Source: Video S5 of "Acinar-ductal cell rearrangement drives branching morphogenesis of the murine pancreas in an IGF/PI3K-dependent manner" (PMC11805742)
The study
The authors culture pancreatic buds from mouse embryos, film cell rearrangements between acinar and ductal cells, and test the roles of actomyosin contractility and IGF/PI3K signalling in branching.

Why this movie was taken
It is part of the test of whether actomyosin contractility matters for epithelial clefts (infoldings between neighbouring groups of acinar cells). The explant, from an R26mTmG embryo, was collected at E12.5, cultured on glass, and exposed to the ROCK inhibitor Y-27632 (10 µg/ml) during imaging. Red: membrane Tomato, described as marking pancreatic epithelial cells. Green: siR-actin, an F-actin dye. Confocal, 20x water objective, stacks of 5 slices 6 µm apart, every 15 min for 15 h. One panel; the first frame shows both colours and the last only green, so the channel display changes during the file. No clock or scale bar is visible in these frames, and how file frames map to real time is unsure. Any arrows are added by the authors.

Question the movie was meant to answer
With ROCK inhibited, how do the epithelial outline, any clefts and F-actin behave over time?

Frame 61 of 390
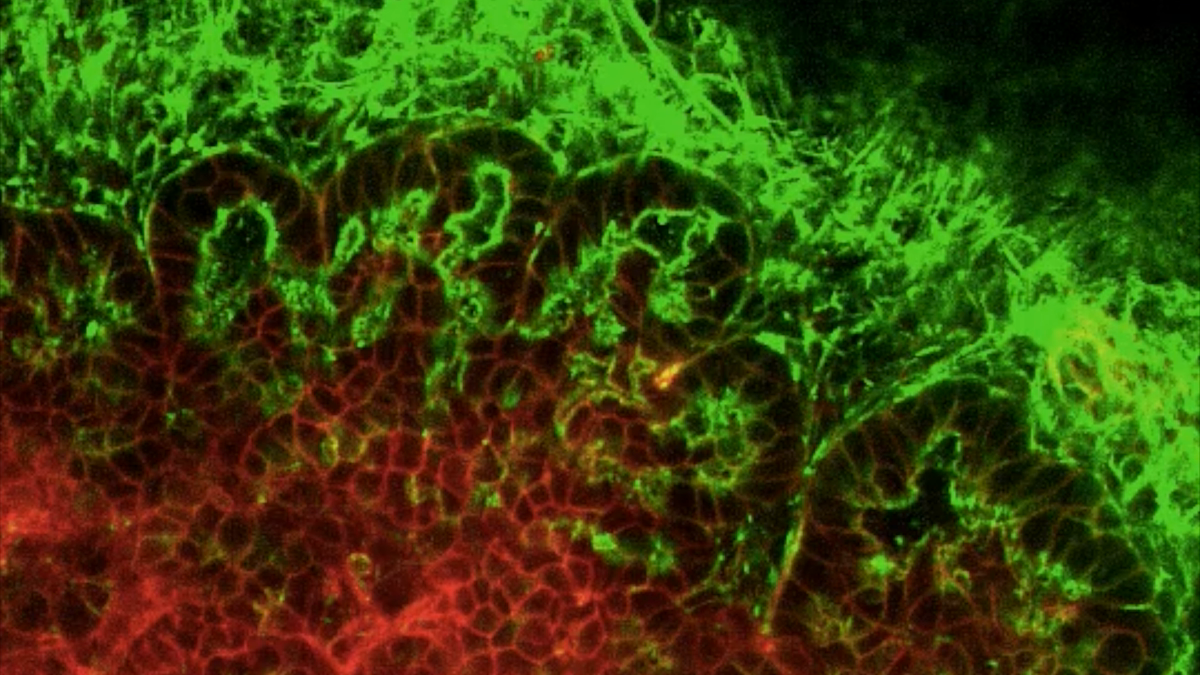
This is an embryonic pancreatic bud: an epithelium that branches inside a sheath of mesenchyme. Rounded tips, where acinar cells form, bulge outward around small lumens, while the interior cells, probably including duct and endocrine progenitors, pack into a solid core. Clefts divide neighbouring tips. In many epithelia, ROCK activates myosin II by raising phosphorylation of its light chain, so actin cables at cell apices and along the basal surface can pull. Y-27632 blocks ROCK, and the experiment asks whether clefts need that tension to form or persist.

At this point the epithelium is still clearly lobed. Membrane Tomato outlines tall cells arranged radially in several tips, and folds lined by Tomato and thin basal F-actin run inward between the first four of them. The fold between the third tip and the small tip below it runs several cells deep and ends on one strongly Tomato- and actin-positive, teardrop-shaped cell, probably a ductal cell anchoring the cleft, though no duct marker is shown. The deepest cleft, beside the lowest tip, holds actin-rich strands that continue into the surrounding tissue; these could be mesenchymal cells or epithelial basal actin. F-actin also lines open, irregular lumens, so apical-basal polarity persists. The mesenchyme is the most actin-rich tissue, with spiky processes reaching toward the free edge; the study's vehicle-treated explant has them too, so they are no sign of the drug.

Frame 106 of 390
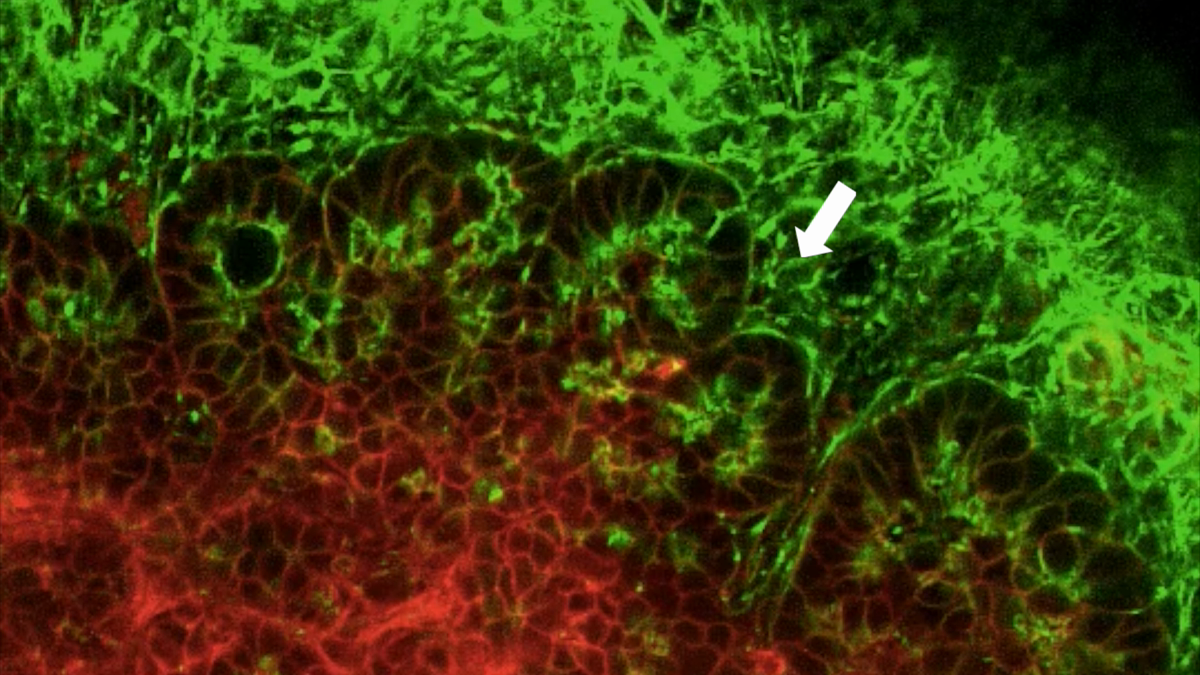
The epithelium is starting to let go of the arrowed cleft, between the third tip and the small tip. Its fold first tightens into a sharp line of Tomato and basal F-actin leading to the teardrop-shaped cell at its base. Late in the interval that line fades to about a third of its peak, most strongly at its inner end, while the bright cell stays inside and an actin-rich cap still covers the small tip. Losing the basal line at the base first fits a cleft whose anchoring cell is letting go as contractility falls, probably because ROCK is blocked, although a change of optical section could contribute. The fold between the second and third tips flattens at its mouth but is still lined inside.

The deepest cleft holds, with actin strands along both flanks and more between them, so it probably contains mesenchyme as well as basal epithelial actin.

Lumens remodel in sequence. In the lowest tip the irregular lumen rounds up, then shrinks until only small apical actin patches remain. The first tip's lumen rounds up later, into a smooth, actin-lined circle. A smooth circle suggests fluid pressure acting on an evenly tensioned apical cortex. The larger lumens of the next two tips give way to scattered actin-rich apical surfaces.

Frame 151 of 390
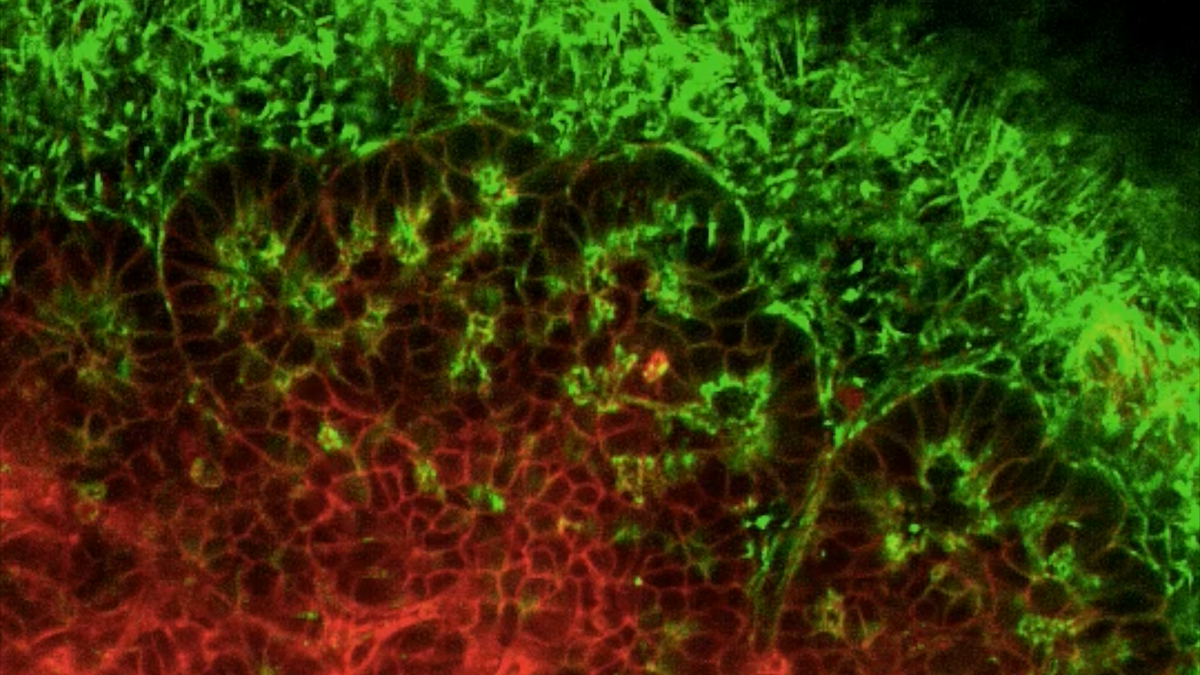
The epithelium loses its inner folds here, one after another, while its deepest cleft persists. Between the third tip and the small tip, the line joining the surface notch to the bright basal cell disappears; epithelial cells fill the gap and that cell, now compact, is left inside. The fold between the second and third tips then loses its basal F-actin, and the one between the first two tips loses its lining last, so their outlines nearly merge across a small surface notch. All three losses fit reduced basal tension under ROCK inhibition, but do not prove it. The far side of the first tip keeps its Tomato and F-actin line, so the basal surface is not fading everywhere. In the deepest cleft the strands gather into a narrower band, probably because basal matrix or trapped mesenchyme keeps its walls apart.

The tips keep cycling their lumens. The first tip's smooth lumen shrinks over a few images to a rosette of small actin-rich patches, following the sequence already seen in the lowest tip, while actin-lined cavities open in the small tip and again in the lowest tip. Fluid exchange between connected lumens could explain this, though shifts in focal plane remain possible. Persistent apical actin shows that inhibiting ROCK has not abolished polarity.

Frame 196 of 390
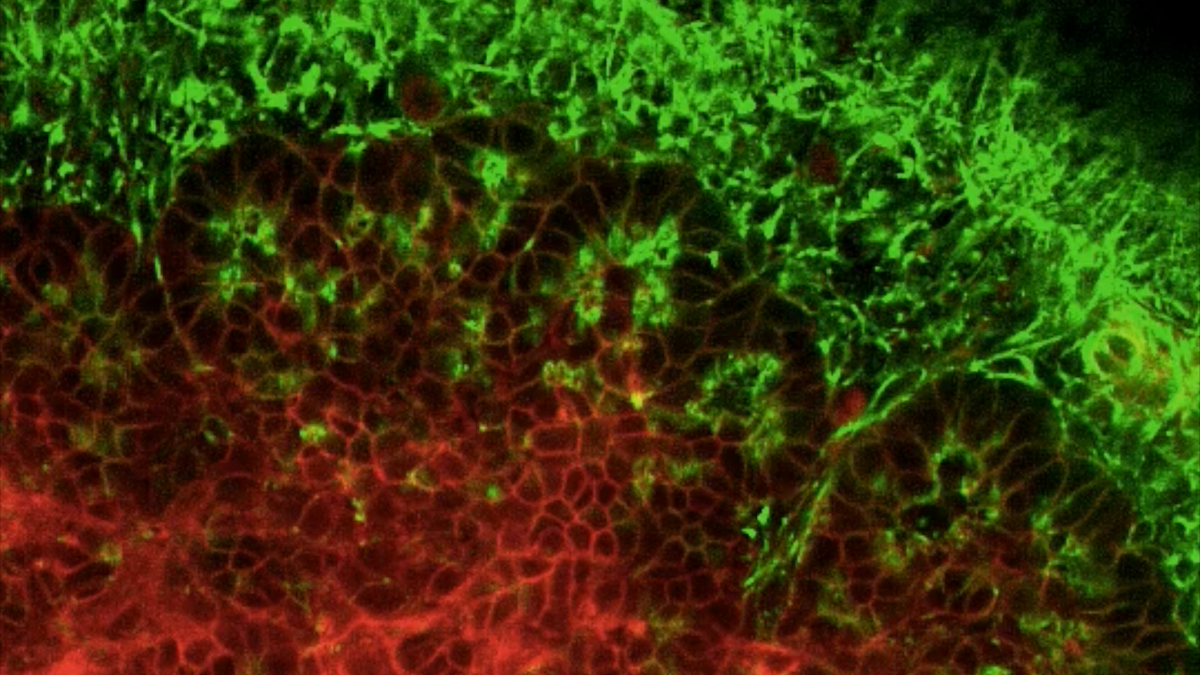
The epithelium is losing what remains of its cleft between the third tip and the small tip. With the inner fold already gone, the actin-rich wedge at the surface notch thins; epithelial cells then occupy the gap, leaving a nearly continuous basal outline with Tomato-marked cell borders converging where the notch was. Basal actin over the third tip also fades and breaks up. This order, from base to mouth, fits a cleft held by basal tension that relaxes when ROCK is blocked, letting neighbouring cells spread or rearrange across it. The outline changes fairly abruptly midway, as a rounded Tomato-positive cell appears in nearby mesenchyme, so a shift in optical section may exaggerate the closure.

The deepest cleft still holds, with mesenchymal strands at its mouth, and so does the cleft on the first tip's far side. Apical actin also persists: the lowest tip's lumen becomes two rounder cavities, while the small tip's clear ring turns patchy. The basal surface therefore seems to change more than polarity does.

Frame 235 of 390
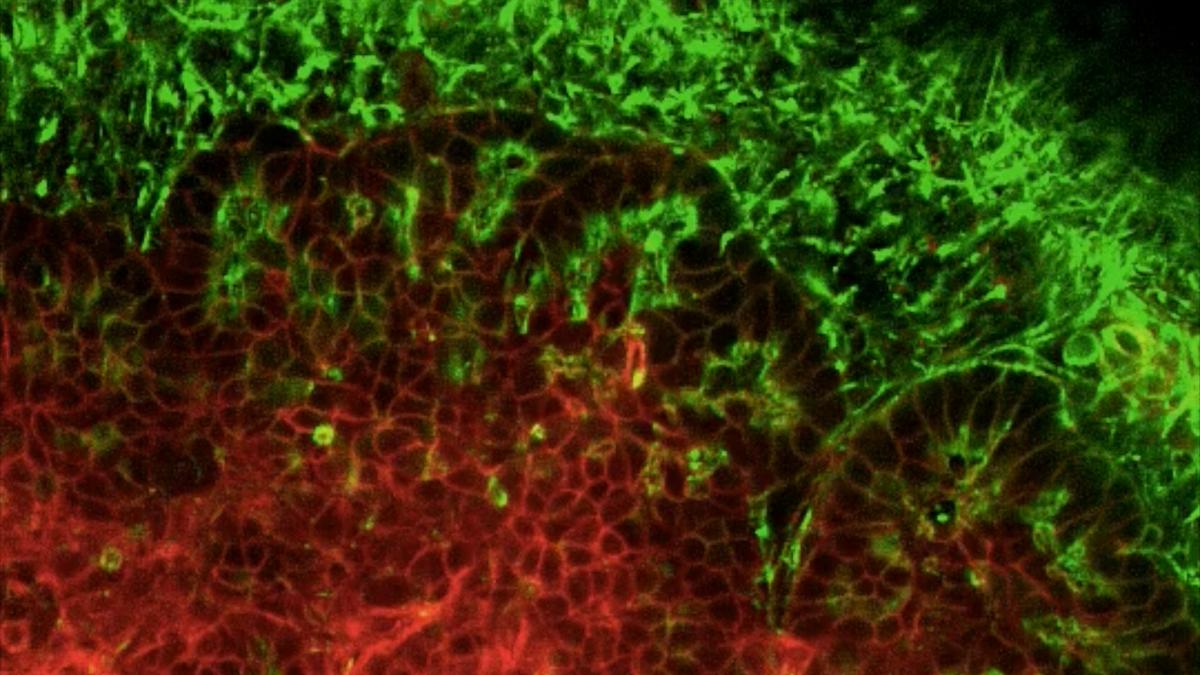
The tips are joining under a smoother basal surface while their apical surfaces reorganise into longer lumens. Where the cleft between the third tip and the small tip disappeared, epithelial cells still form one continuous outline as the surrounding mesenchyme shifts. This persistence makes real closure more likely than a passing change of focal plane. The arrangement fits weak basal tension, although growth could also fill the notch. Cells at the surface of the second tip now look polygonal rather than tall, so they have either rearranged or are being cut nearer the tip's surface.

Beneath this edge, scattered actin patches sharpen into elongated loops and slits in the second tip and an arch in the third, while small actin-lined rings stand out in the core. In the mouse pancreas, lumens already form an interconnected plexus at E12.5 that is later remodelled [PMC6080801], so these are probably parts of that plexus changing shape, though connections are not resolved. The lowest tip's cavities shrink early to small central openings surrounded by tall, radially arranged cells, so apical-basal order persists with ROCK inhibited.

The deepest cleft also persists, with a dark gap between its actin-rich strands, so clefts differ in their resistance to the drug.

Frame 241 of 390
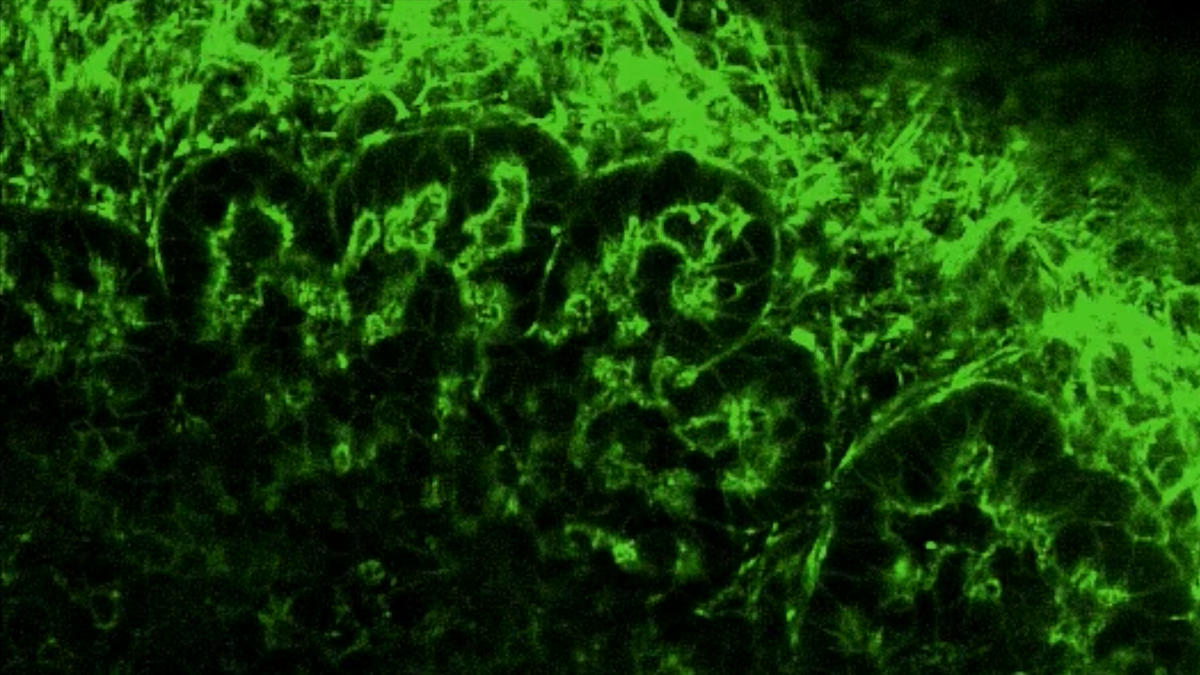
The tissue did not rebuild its clefts here. The whole epithelium changes at once, too abruptly for cell rearrangement, just as Tomato drops out and only siR-actin remains. Every tip, lumen and cleft strand now matches the second image of the recording, first shown at frame 69, so the actin channel has restarted near the beginning and this is not recovery from the drug.

As that early state, it shows what the epithelium later lost. Thin, nearly continuous basal F-actin wraps each rounded tip and folds inward between the first and second tips, between the second and third, and between the third tip and the small tip, where the outline had merged by frame 235. Strands also line the deepest cleft, the one that persisted. The comparison supports a loss of several inner folds under ROCK inhibition, though without an untreated stretch of the same explant it does not prove the cause.

Apical F-actin surrounds broad, irregular lumens in several tips. The elongated lumens of frame 235 were therefore part of continuing remodelling rather than a new stage.

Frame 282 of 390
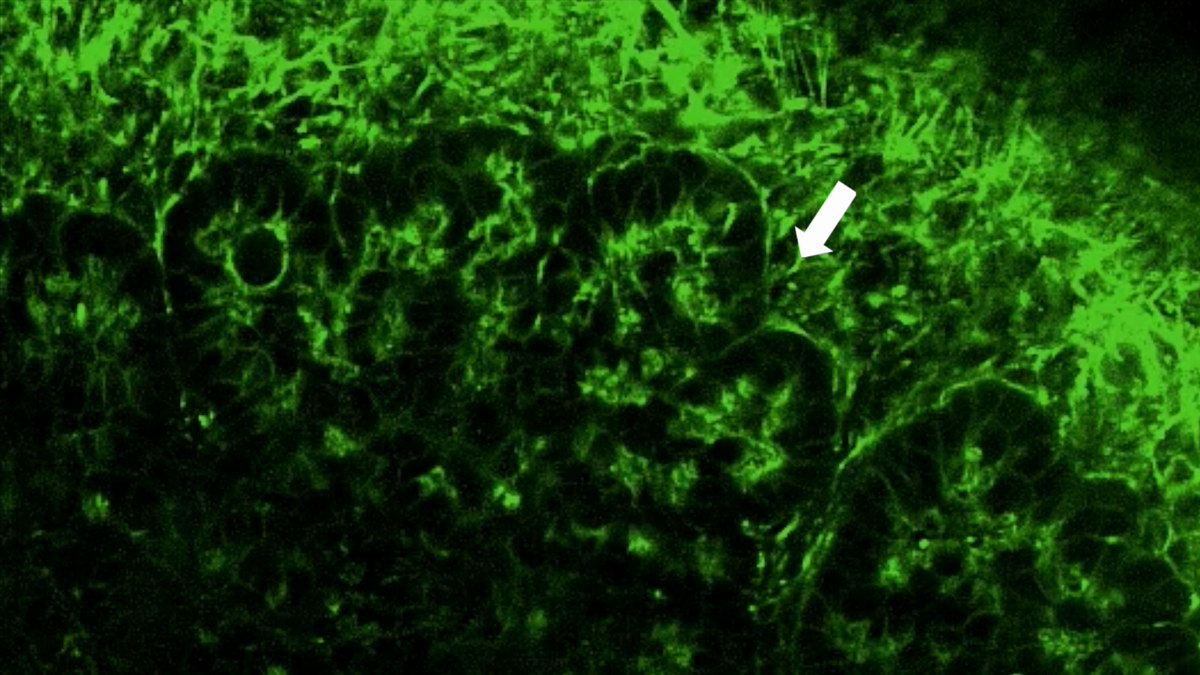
The epithelium is repeating its earlier lumen changes, which confirms that this is the same recording replayed with siR-actin alone, not recovery or a new response. As in the first pass, the lowest tip's irregular lumen rounds up and then shrinks to small apical patches. The first tip's lumen later becomes a smooth, actin-lined circle, while the second tip's broad loops break into patches.

Without Tomato, the basal surface is easier to follow. F-actin running inward between the third tip and the small tip below it weakens near its inner end, and the third tip's flank straightens toward the arrowed notch. An actin-rich cap still covers the small tip, so this cleft is shallowing before it is lost. That fits local loss of basal tension, although a shift in optical section could contribute. Mesenchymal cells at its mouth keep rearranging, so they may also change how the tissue pushes on the cleft. Strands still line the deepest cleft.

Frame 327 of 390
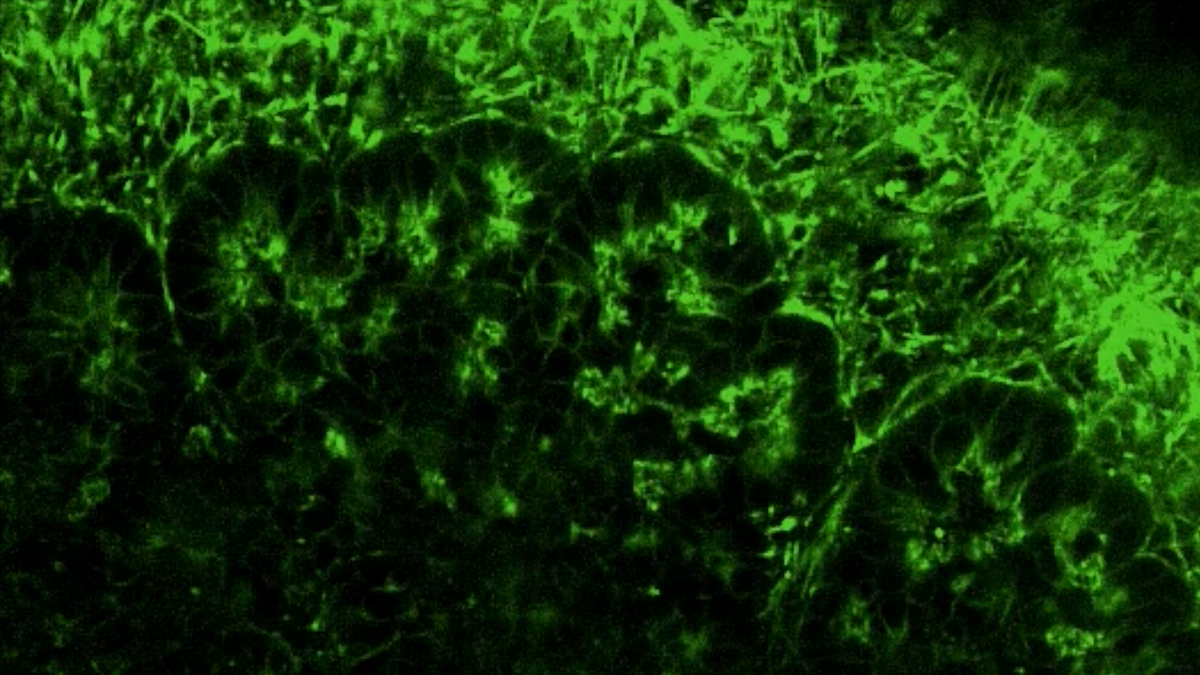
The cleft between the third tip and the small tip is being reduced to a surface wedge. Basal F-actin along the third tip's flank becomes patchy and its inward extension is lost. The remaining actin gathers over the small tip's shoulder, while epithelial cells sit behind it with only faint borders. That fits slack basal tension letting cells bridge the fold, with mesenchyme perhaps still wedged at its mouth. The neighbouring folds go the same way: the lines between the second and third tips and between the first two lose F-actin, leaving weakly lined surface notches. The first tip's far side keeps its strong line, so the loss is local rather than general. The deepest cleft narrows to an actin-rich point at its mouth but persists.

Apical remodelling continues: the third tip's actin forms an arch, the small tip opens an actin-lined cavity, and the lowest tip's apices spread around an open centre.

The first tip's smooth circle shrinks over successive images to a tiny ring and then a rosette. It grew out of the tip's irregular lumen, and with Tomato its interior was empty where rounded cells elsewhere keep a faint membrane haze, so it is a collapsing lumen rather than a rounded dividing cell.

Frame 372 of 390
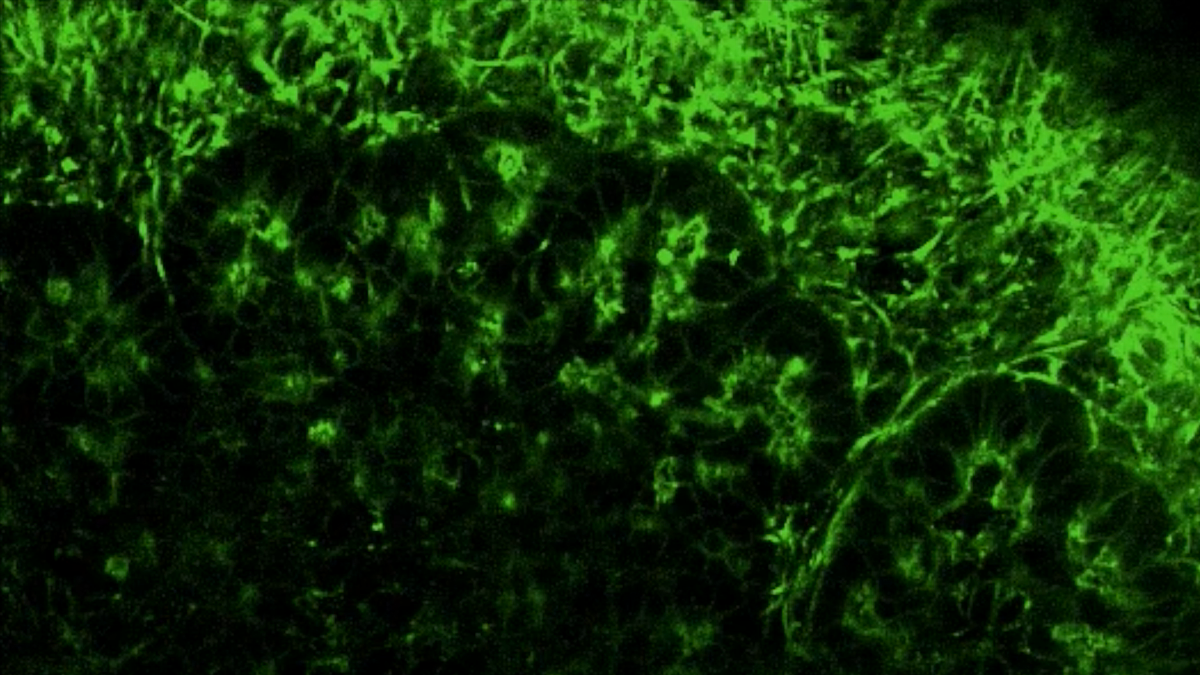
The epithelium is losing the last actin-rich wedge between the third tip and the small tip. The wedge shrinks to a spot and is gone early in the interval. Thin cell borders then converge on a shallow dent, so cells now bridge most of the former fold. More gradually, basal F-actin over the second and third tips becomes faint and broken. That fits a slackening basal cortex under ROCK inhibition, but siR-actin in the mesenchyme dims too, by about an eighth here, so dye loss accounts for part of the fading and a focal shift could add to it.

The deepest cleft and the one on the first tip's far side keep their actin strands, so the loss is selective. Mesenchyme or matrix held inside probably props them open.

Apical surfaces still reorganise: the third tip's arch narrows into two limbs flanking a slit, then its cap splits; the small tip's cavity breaks into patches. The lowest tip keeps tall radial cells around an actin-lined opening, so polarity outlasts the basal change.

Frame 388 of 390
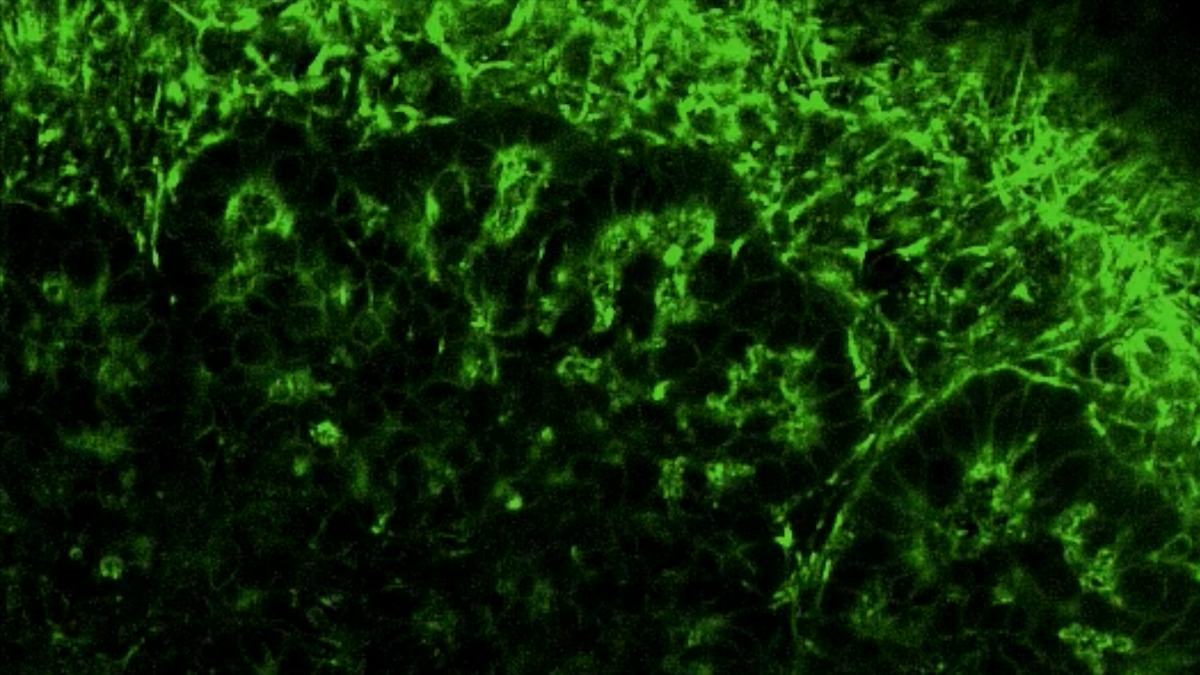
The epithelium finishes with its cleft between the third tip and the small tip almost erased. The dent flattens in stages, until both flanks form a nearly straight slope with only faint cell borders behind it. Low basal tension under ROCK inhibition probably lets cells level the fold, but growth or mesenchymal pushing could contribute.

The deepest cleft stays open, its actin now in looser, partly broken strands, and the cleft on the first tip's far side also remains, though its inner strand shortens.

Apical surfaces keep reorganising in different directions: the third tip's two limbs rejoin as a broad arch, so the split in its cap was temporary or a focal effect. The first tip's patches form a ring, the second tip's spot lengthens into a loop, and the lowest tip's opening closes to a rosette among radial cells. Polarity thus persists as the outline smooths.

